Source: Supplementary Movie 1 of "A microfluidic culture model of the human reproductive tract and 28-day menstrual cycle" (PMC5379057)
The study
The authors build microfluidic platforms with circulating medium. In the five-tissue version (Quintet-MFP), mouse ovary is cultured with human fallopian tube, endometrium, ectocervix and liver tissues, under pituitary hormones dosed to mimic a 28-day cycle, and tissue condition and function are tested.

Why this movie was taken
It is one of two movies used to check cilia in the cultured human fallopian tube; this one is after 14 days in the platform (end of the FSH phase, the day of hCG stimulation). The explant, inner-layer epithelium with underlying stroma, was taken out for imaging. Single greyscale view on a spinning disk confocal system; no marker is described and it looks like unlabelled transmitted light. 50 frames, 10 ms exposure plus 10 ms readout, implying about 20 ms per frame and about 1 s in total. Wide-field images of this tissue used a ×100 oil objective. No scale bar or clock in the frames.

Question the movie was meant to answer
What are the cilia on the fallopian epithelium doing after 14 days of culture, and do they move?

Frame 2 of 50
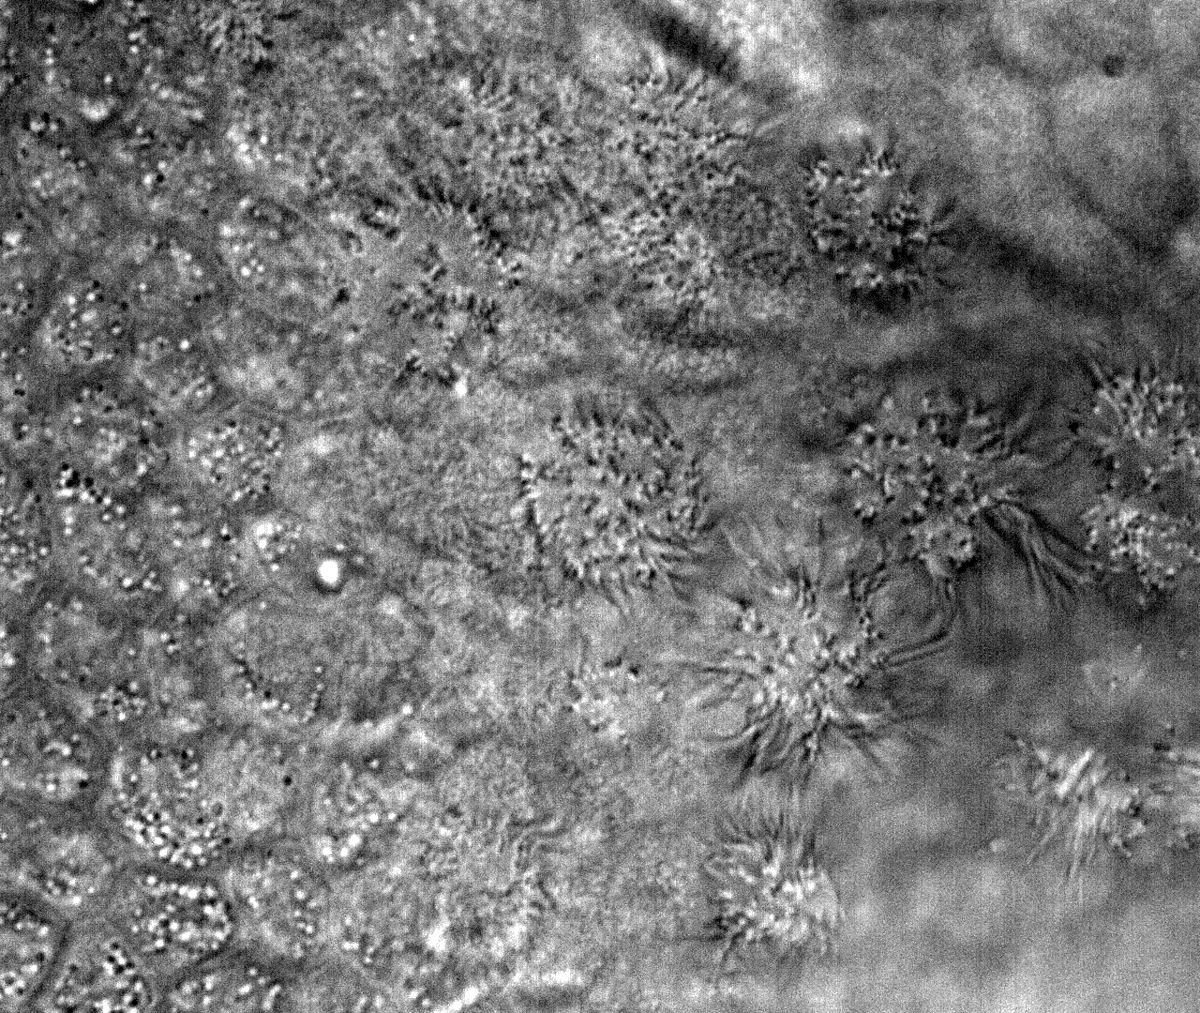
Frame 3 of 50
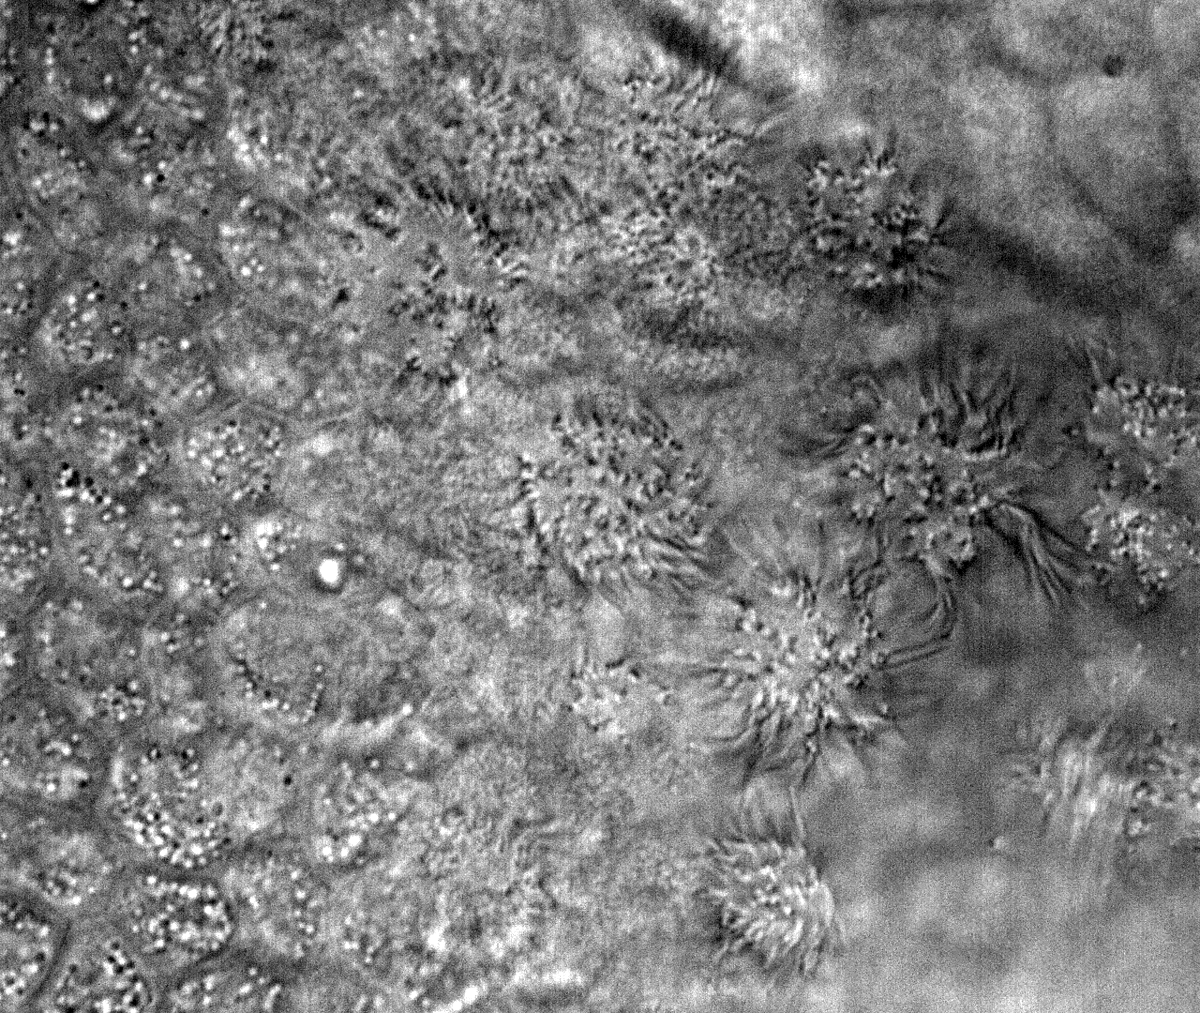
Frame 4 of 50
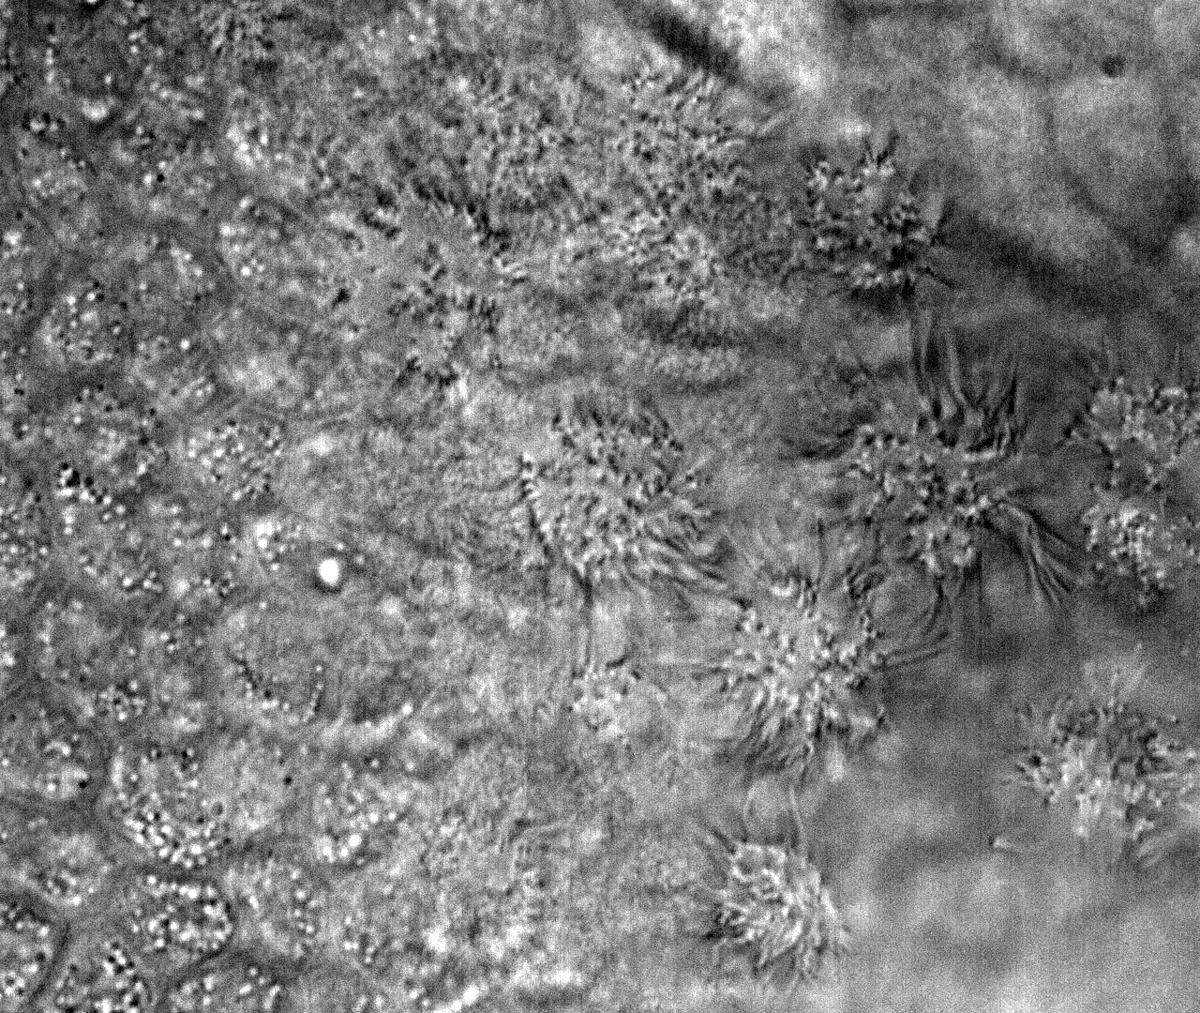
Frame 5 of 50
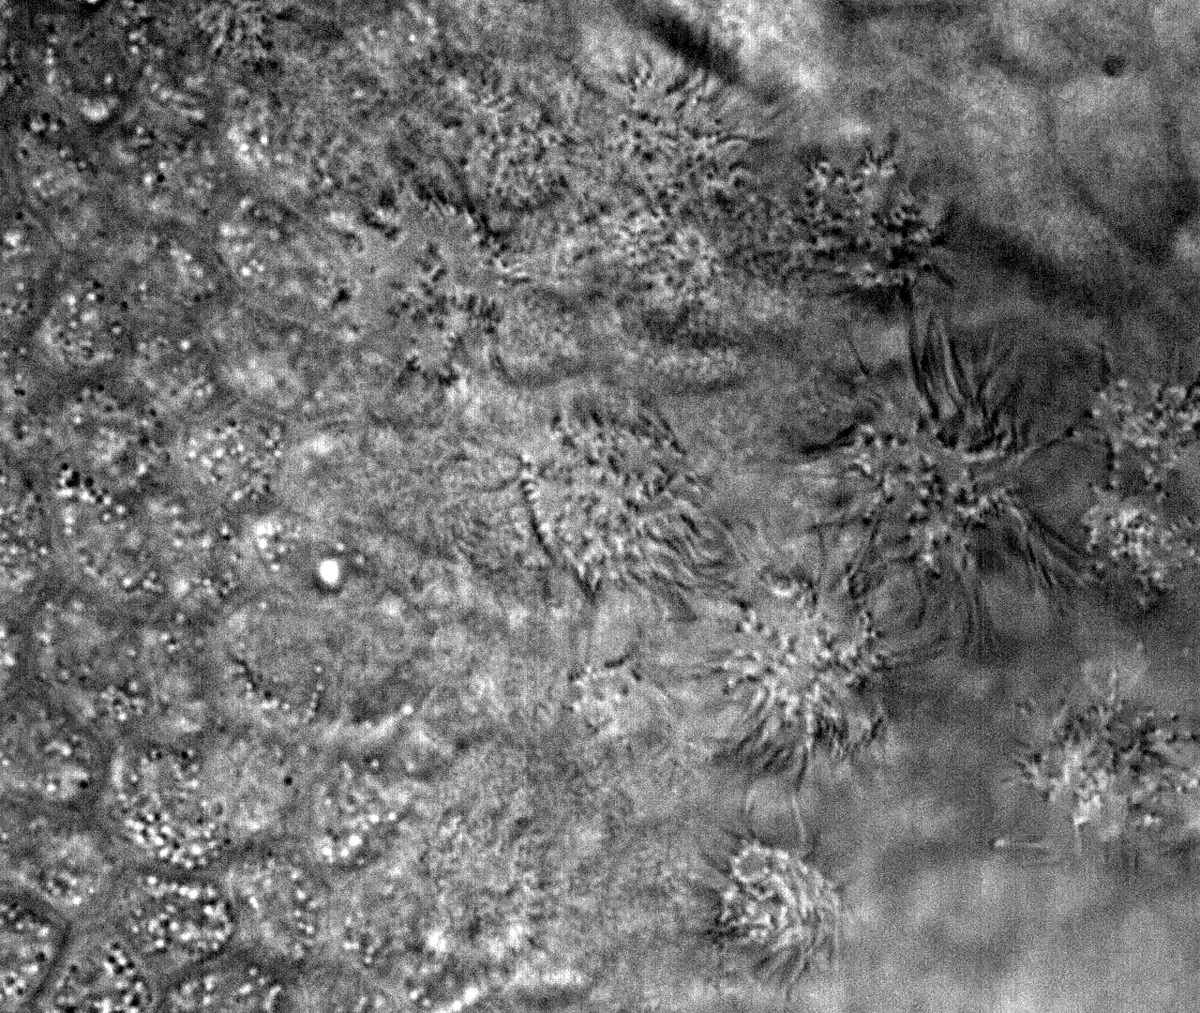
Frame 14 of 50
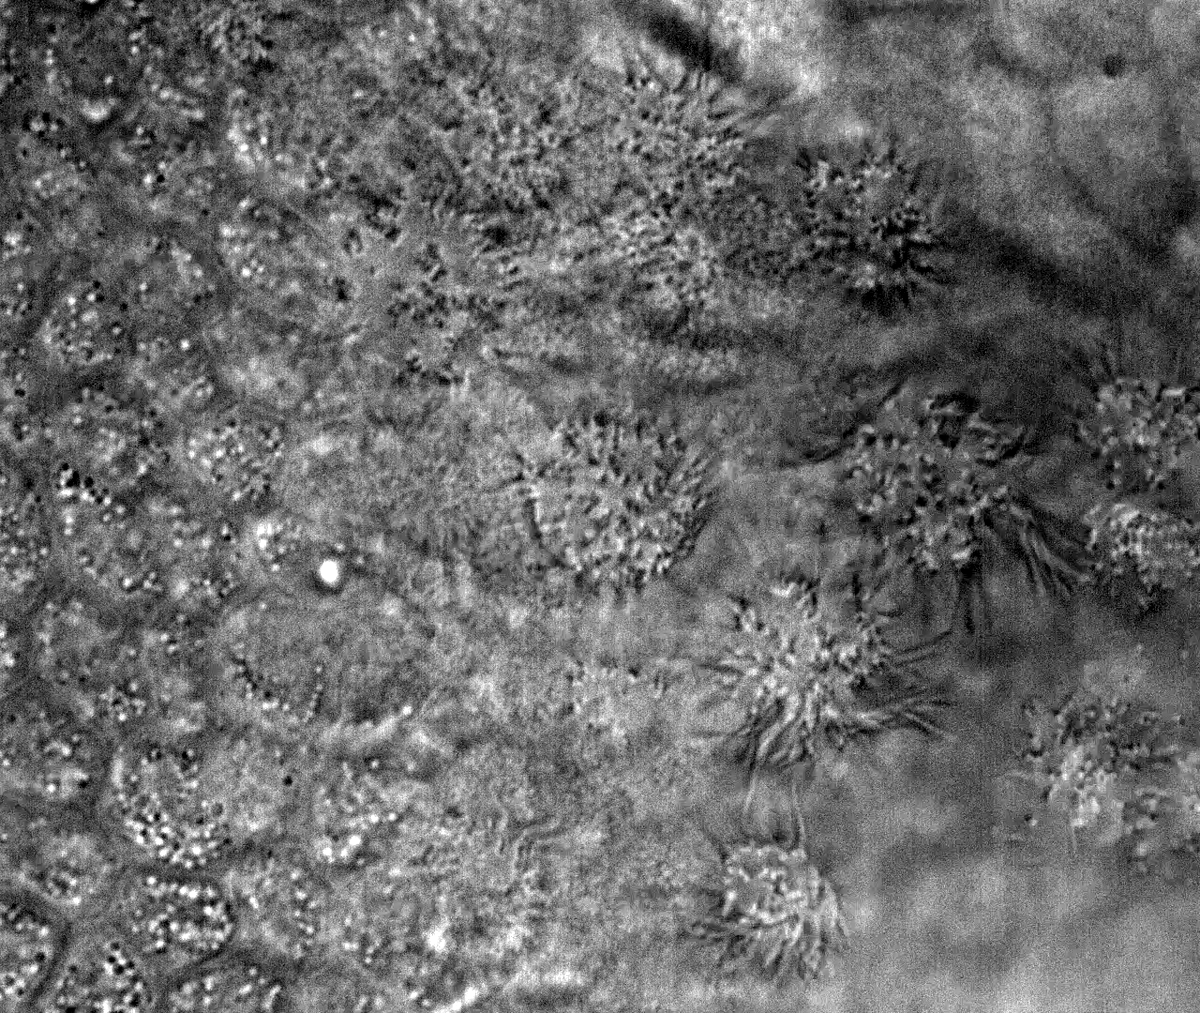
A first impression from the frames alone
Three neighbouring cells may share one rhythm with staggered phases, instead of beating independently. Seen in frames: the dense round tuft begins pushing its bundle out at about frames 2-3, 16, 30 and 44-45. The upper neighbour's lower-lobe cilia leave their end-on position in the kymograph at about frames 5, 18-19, 32-33 and 47, roughly 2-3 frames later each time. The splayed cell's sideways bundle starts out at about frames 9-10, 22-23, 36 and 50. All three therefore have intervals of about 13-14.5 frames in a fixed order. This revises my earlier reading of 260 ms and 280 ms as separate rhythms, because one frame is 20 ms and the estimates overlap. The outlying tuft (about 9 frames) and the small tuft (about 11 frames) do not join. Established: ciliated tissues can synchronise with phase lags through fluid or mechanical coupling. Inference: shafts from these cells reach across the gap, so contact or flow could lock this local group while other cells stay unlocked. The splayed cell's lag behind the dense tuft may shrink from about 7 to 5-6 frames, so the locking could be loose or coincidental; only three to four cycles are recorded.

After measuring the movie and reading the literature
Three neighbouring ciliated cells do not share rhythm
Three neighbouring ciliated cells in cultured human fallopian tube looked as if they beat to one shared clock, but one of the three gains about a quarter of a beat on the other two within one second, so at most two of them could be keeping time together.

Multiciliated cells can fall into step when fluid or contact couples them. The first reader suspected this in three neighbours around one gap: a dense tuft, the lower lobe of an upper cell, and a splayed cell, each starting its stroke every 13-14.5 frames in a fixed order.

Coupling itself cannot be tested here: there is one second of film, and nothing was perturbed. What can be tested is whether the three keep one clock. The strokes are there, roughly when stated, and the tissue is steady with lamp-like flicker normalised away. But two of the three pairs drift. The dense tuft repeats every 14.3 frames, the upper-cell bundle every 14.05 and the splayed cell's sideways bundle every 13.14. By the end the sideways bundle has gained 0.26 of a beat on the dense tuft and 0.22 on the upper bundle, wherever the regions are placed; random halves of any one of these bundles part by no more than 0.037. The shrinking lag that the reader noticed is thus a difference in rate, and meets the reader's own refuting condition of different mean periods.

Several results go the other way. The dense tuft and upper bundle part by only 0.04. The trio is closer in rate than most: 6 of 165 trios are as close, although it was picked for looking alike. The top and bottom of the sideways bundle part by 0.16, so the margin is modest. Closer cells are weakly more alike (p 0.047). A lock of one pair, or weak coupling, stays open.

Two of the three cells also seem mixed inside: 13.15 against 15.15 frames in the splayed cell, 12.95 against 14.15 in the upper one. Which bundle one picks decides which neighbours agree. Overlapping cilia, or two cells taken for one, could explain this.

Elsewhere in the field clear periods run from 9 to 17 frames, about 2.9 to 5.4 Hz at 20 ms a frame. In the 21-day movie five of six adjacent pairs drift and one hardly does.

The source paper reports only that cilia still beat and shows a still of this field; Figure 6, the supplement text and the peer-review passages add nothing on rhythm. The nearest paper opened describes patchy frequency limiting synchrony in zebrafish epithelia; loss of coordination within and between cells is known in mutant mouse ventricles, and locking, slips and drift in Volvox pairs. I judge a rhythm shared by all three cells not real over this second; the rest is an ordinary frequency mosaic.

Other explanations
1. Lock of all three cells (about 5%). For: fixed order of events, close rates (6 of 165). Against: 2 of 3 pairs drift.
2. Lock of only the dense tuft with the facing bundle of the upper cell (about 20% as a sub-claim, compatible with the best explanation). For: -0.04 cycle in 12 of 12 region placements within -0.05 to -0.03. Against: 14.3 and 14.05 frames can coincide by chance in 50 frames; the upper cell's top lobe runs at 12.95.
3. Weak coupling with slow drift or slips (about 15%). For: close rates, weak distance effect; known for flagellar pairs (PMC4113993). Against: the dense vs splayed drift (-0.04, -0.05, -0.13, -0.20, -0.27) shows no jump, but one second is too short to see a slip, so this is poorly tested.
4. Flicker or stage motion (about 1%). Against: normalised flicker, cells with many different periods, small drift.

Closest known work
Nearest: PMC9940908 (opened in part), zebrafish nose and adult brain: heterogeneous beat frequency in patches, cilia of one cell near one frequency, coherence lost beyond about 20-30 micrometres. Same: a frequency mosaic limits synchrony. Differs: dense fish carpet, not human tube. Left as new: only that this cultured human tube shows a mosaic too, with two cells that may be mixed inside.
PMC11870595 (opened in part), mouse ventricle: locally coordinated domains; in nNOS knockouts neighbours are uncoordinated and some cells lack synchrony within the cell. Differs: mutant ependyma.
PMC4113993 (opened in part), Volvox pairs: locking when close, slips at intermediate distance, linear drift when far. Same: phase-drift test. Differs: isolated flagella on pipettes.
PMC9680496 (opened in part): review of metachronal coordination, including oviduct.
PMC6467870, PMC3651731, PMC5948789 (not opened; search openings only): airway coordination and fallopian beat frequency.

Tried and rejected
Phase-locking value over 50 frames: high even for non-adjacent pairs (0.98), uninformative. Whole-cell fits of the splayed and upper cells mix bundles and are unstable (14.9-15.4), replaced by bundle fits. Trio chance from whole-cell periods (8.5%) replaced by 6 of 165 from bundle periods, which is less favourable to my reading. The half-period explanation of the 8.0-frame patch in movie 2 was checked with one harmonic only: best 8.1; its neighbour's 16.3-frame fit is weak (0.17). Mantel p 0.047: one field, hand-chosen regions.

